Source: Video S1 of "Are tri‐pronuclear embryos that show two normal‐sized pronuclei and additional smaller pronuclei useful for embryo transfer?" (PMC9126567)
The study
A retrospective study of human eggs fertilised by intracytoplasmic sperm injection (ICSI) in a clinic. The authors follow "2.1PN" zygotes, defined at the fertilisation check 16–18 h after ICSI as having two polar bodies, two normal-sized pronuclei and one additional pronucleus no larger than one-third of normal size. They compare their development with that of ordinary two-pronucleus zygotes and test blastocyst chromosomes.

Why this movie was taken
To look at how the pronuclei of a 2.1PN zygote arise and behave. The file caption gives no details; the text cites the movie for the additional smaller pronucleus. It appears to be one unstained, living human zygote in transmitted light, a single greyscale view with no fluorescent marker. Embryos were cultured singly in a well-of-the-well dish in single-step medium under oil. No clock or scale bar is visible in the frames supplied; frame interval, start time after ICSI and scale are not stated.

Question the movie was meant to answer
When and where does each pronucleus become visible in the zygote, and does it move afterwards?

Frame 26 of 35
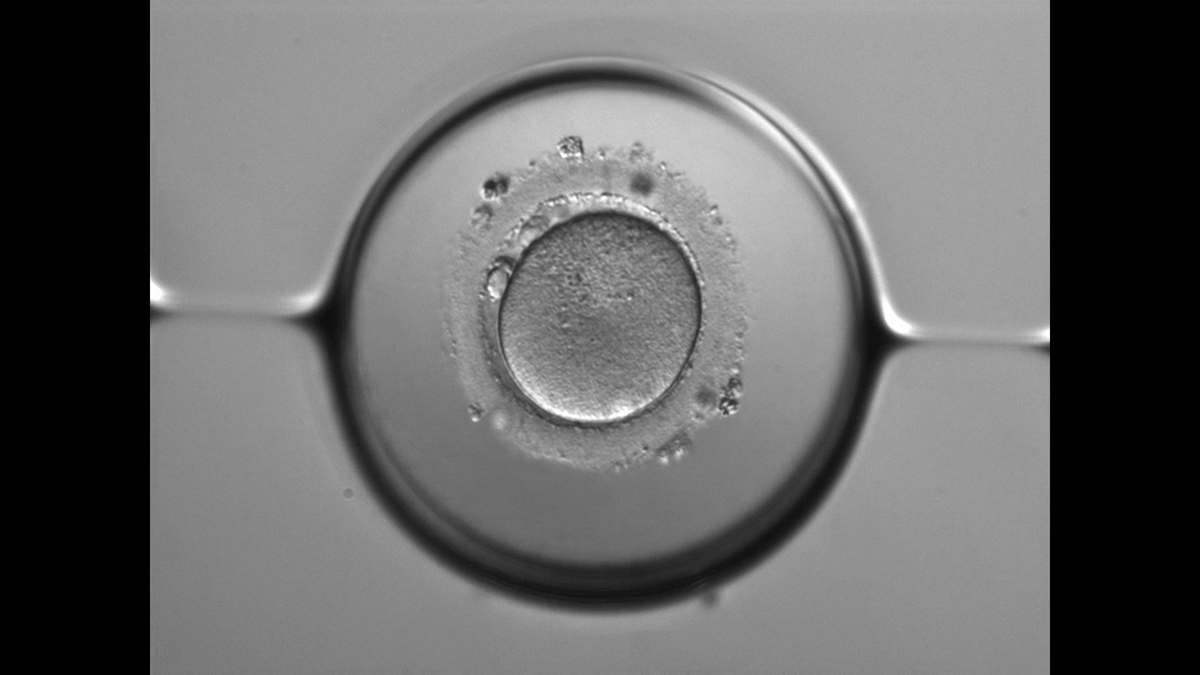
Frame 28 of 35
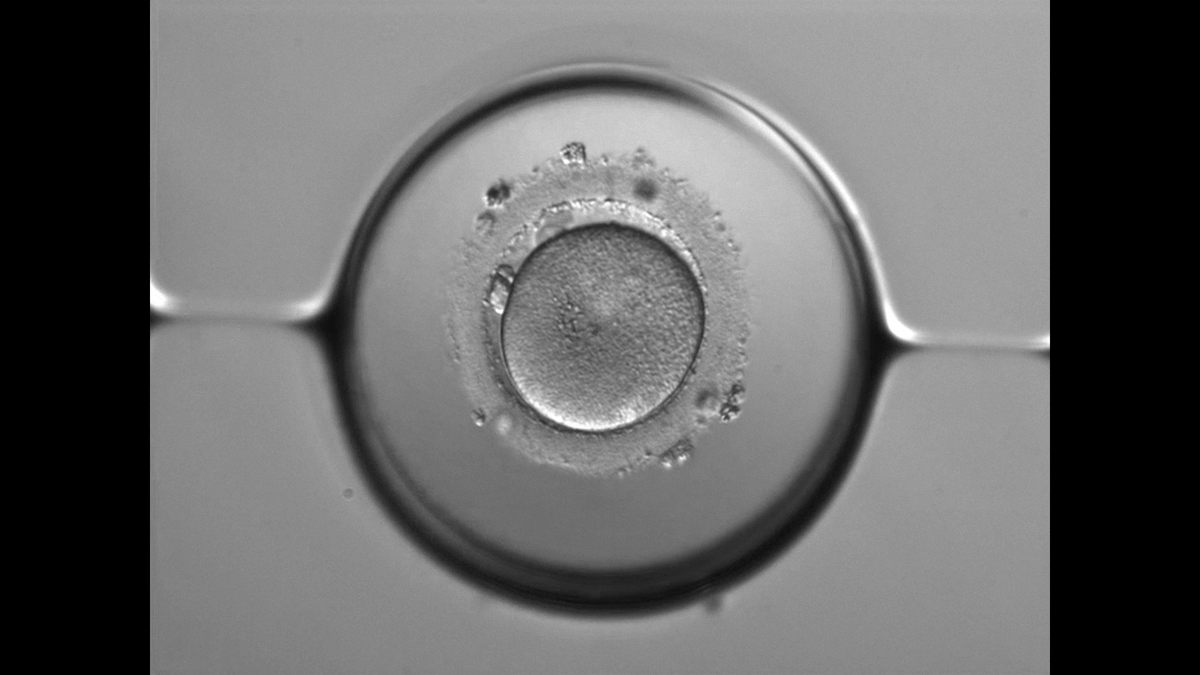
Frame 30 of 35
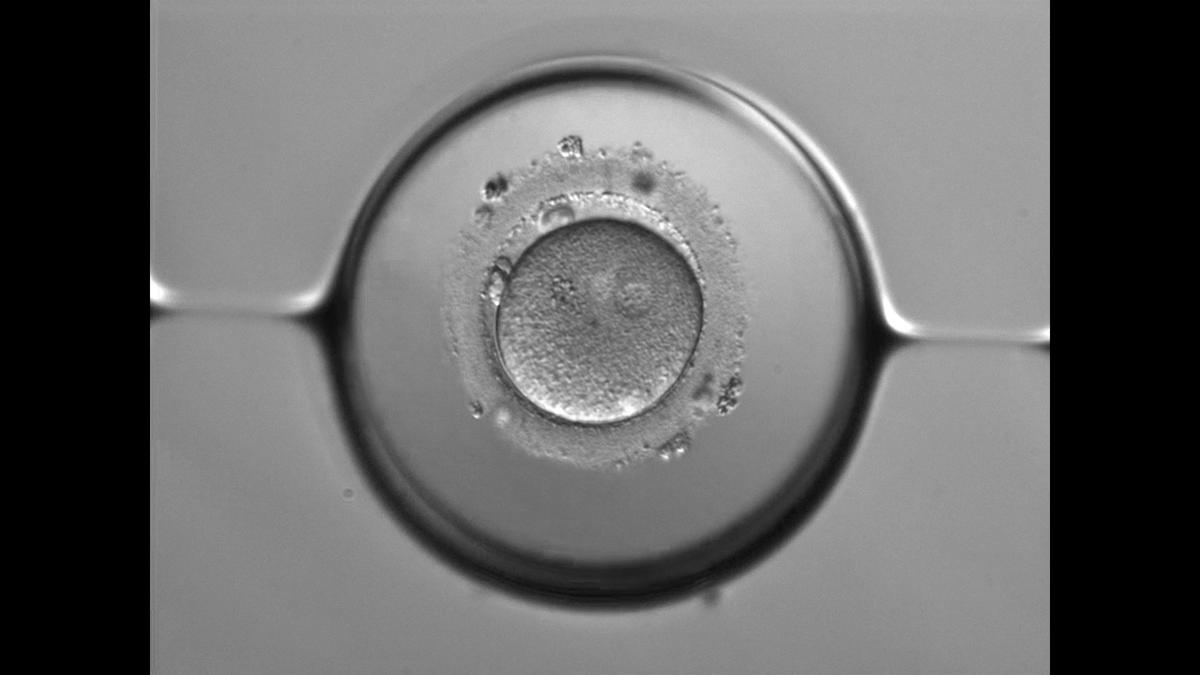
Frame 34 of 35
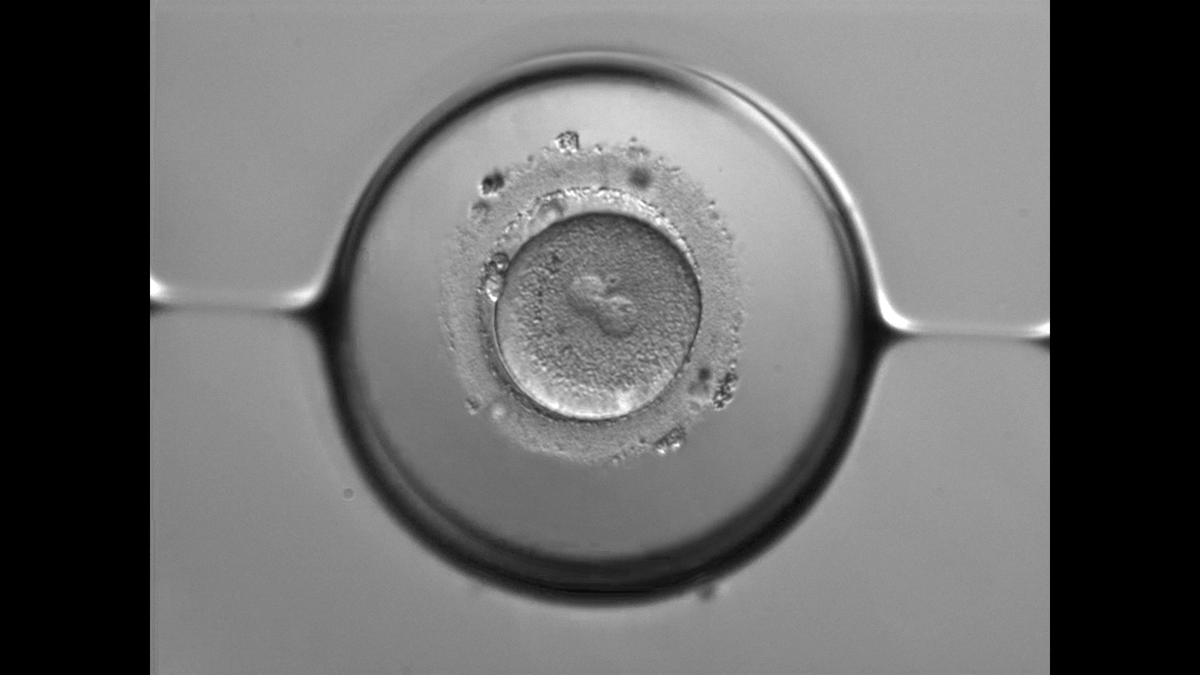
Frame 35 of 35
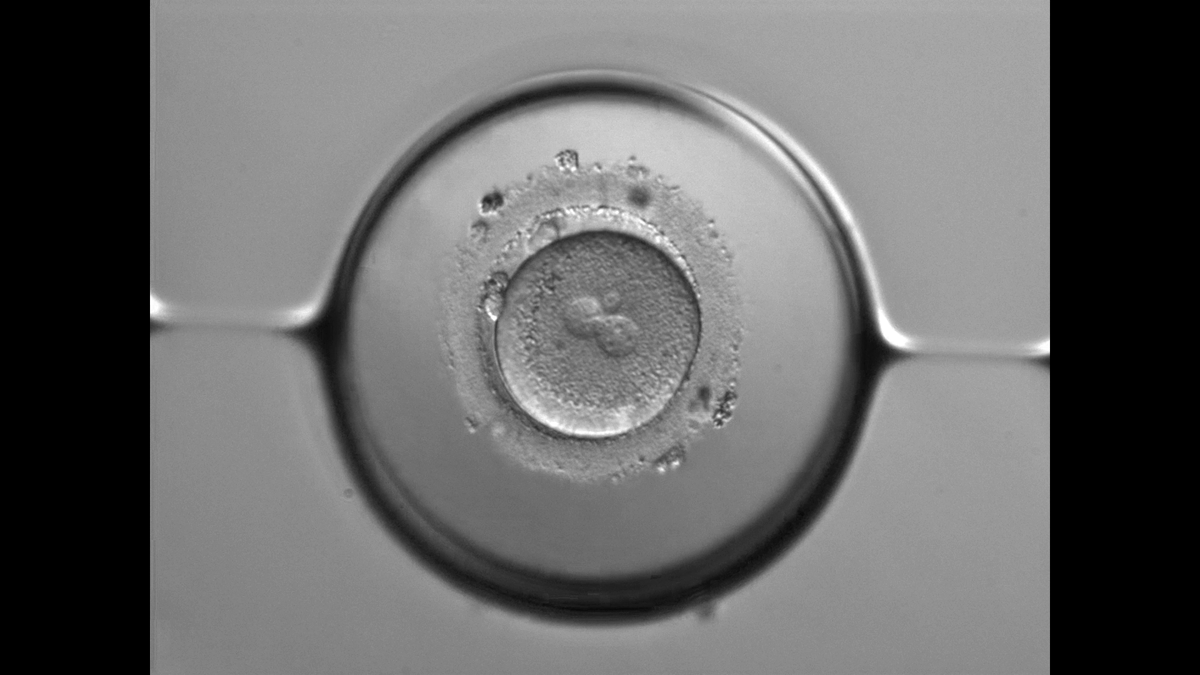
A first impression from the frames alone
The small pronucleus emerges late beside an irregular, lobed second pronucleus, with no approach from elsewhere. Seen: the second pronucleus has an uneven, lobed outline in frames 31-34 while the first is rounder. A small body is hinted at against it around frame 32, is ringed around a dark granule at frame 34 and is distinct at frame 35. No travel is seen. Known: nuclear envelopes can form around separated chromosomes. Inference: besides an independent micronucleus from a chromosome left apart, the second pronucleus may have assembled as lobes or karyomeres that fused incompletely, or a lobe may have pinched off. Another option is that a body already present rotated out from behind the larger pair. These routes differ in expected ploidy consequence.

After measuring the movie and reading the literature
Small extra pronucleus: ordinary, and already shown
In one fertilised human egg a tiny third nucleus is already ringed beside the egg-derived nucleus three frames before the last, but the idea that it budded from, or failed to join, a lobed nucleus is not shown by the images.

What this movie cannot show comes first. It is one zygote, one focal plane per time, with no DNA or envelope label and no second movie. Where the small nucleus was before frame 32 could not be established, and whether the female pronucleus was truly lobed in frames 30-33 could not be decided.

A normal human zygote has one pronucleus from the egg and one from the sperm. This one has a third, tiny one. The first reader thought it emerged late beside a lobed second pronucleus, without approaching, perhaps as an unfused lobe or a fragment.

The small nucleus is real. It is a ring with a dark granule at the upper right of the female pronucleus in four of four frames, 32-35, by eye. A filter restricted to the body ranks it first in three of four; frame 33 fails. It is already ringed at frame 32, earlier than stated. From there it keeps its spacing from both large pronuclei, so no approach or separation is seen in those frames.

The lobing is unproven. Lighting is oblique, so each nucleus has a bright and a dark side, and the small body adds a bump to the female's bright cap. The outline measure is mixed: at the low threshold the female is more irregular than the male in four of four frames 30-33; at the middle threshold in only two of them. Synthetic tests show round and lobed shapes overlap on this measure, with the female values fitting round without excluding lobed. By frames 34-35 the female is smooth.

An apparent earlier trace at frames 30-31 failed its controls: frames before pronuclei scored as high.

The paper supplies the rest. Its Figure 1 is this zygote and circles the small nucleus first under the second polar body, then touching the female pronucleus. The text reports later formation and movement and suggests lagging chromosomes. I could not confirm the first position; its spot is at chance in frame 29, but my filter is too weak to refute it. The nearest independent paper opened assigns 243 of 304 small pronuclei to the female side.

Best reading, inferred: an ordinary maternal micronucleus, about 65%. A piecewise female pronucleus with one unfused part remains possible, about 15-17%; pinching off is unlikely. Cause, chromosome content and ploidy consequence are untested here. The finding is largely the paper's own, plus a shape inference that the pixels neither establish nor fully exclude.

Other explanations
(1) Lobes or karyomeres of the female pronucleus that failed to fuse. For: the female patch is elongated or two-part in frames 29-31, and its outline is more irregular than the male's in 4 of 4 frames 30-33 at the low threshold. Against: that excess vanishes at the middle threshold in frames 31 and 33, values fit round synthetic nuclei, the outline is smooth in 34-35, no bridge is resolved. Not excluded; about 17%. (2) Pinching off. For: touching in frames 31-33. Against: the ring is already closed at frame 32, no neck, spacing constant from 32 to 35. About 5%. (3) A body formed beside the female and merely hidden by focus or rotation before frame 32, with no travel from under the polar body. The pre-32 test could not decide. About 12%. (4) Vacuole or granule cluster: against it are the nucleolus-like granule and the authors' identification. About 1%.

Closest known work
Nearest: PMC9126567 (opened, the source): same zygote and small pronucleus, lagging-chromosome origin proposed; it claims travel and does not describe outline. PMC11224203 (opened, keyword passages): 304 time-lapsed 2.1PN zygotes, small pronucleus 10.2 um, 79.9% assigned female, 1.0% male, 19.1% unknown; same association, no envelope-assembly mechanism in the passages read. PMC11989818 (opened, keyword passages): second polar body behaviour; nothing on small pronuclei in them. PMC10000260 (abstract only): female pronucleus size and chromosome copy number. What is left as new: only that the ring is closed by frame 32 and that the authors' early position cannot be confirmed in the supplied pixels, in one zygote; neither is a biological finding. Searches for karyomeres or micronuclei in human pronuclei gave no direct hit.

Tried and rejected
Watershed segmentation crashed part-way; its solidity values (female 0.80-0.88, male 0.88-0.93 in frames 30-31, which would favour an irregular female) were not relied on because regions merged. My first statement that the female shows no excess irregularity in frames 31-34 was too strong: it held at the middle threshold only. The joint 30+31 detection with a wide template was rejected after body-only and pre-pronuclear controls. Single-frame filter hits in frames 30 (0.71) and 31 (0.66) equal background. Synthetic controls show the outline measure is underpowered on single frames. Figure pixels were not available to scripts, so frame matches and the transferred circle are visual; the weak filter cannot disprove the authors' early position.

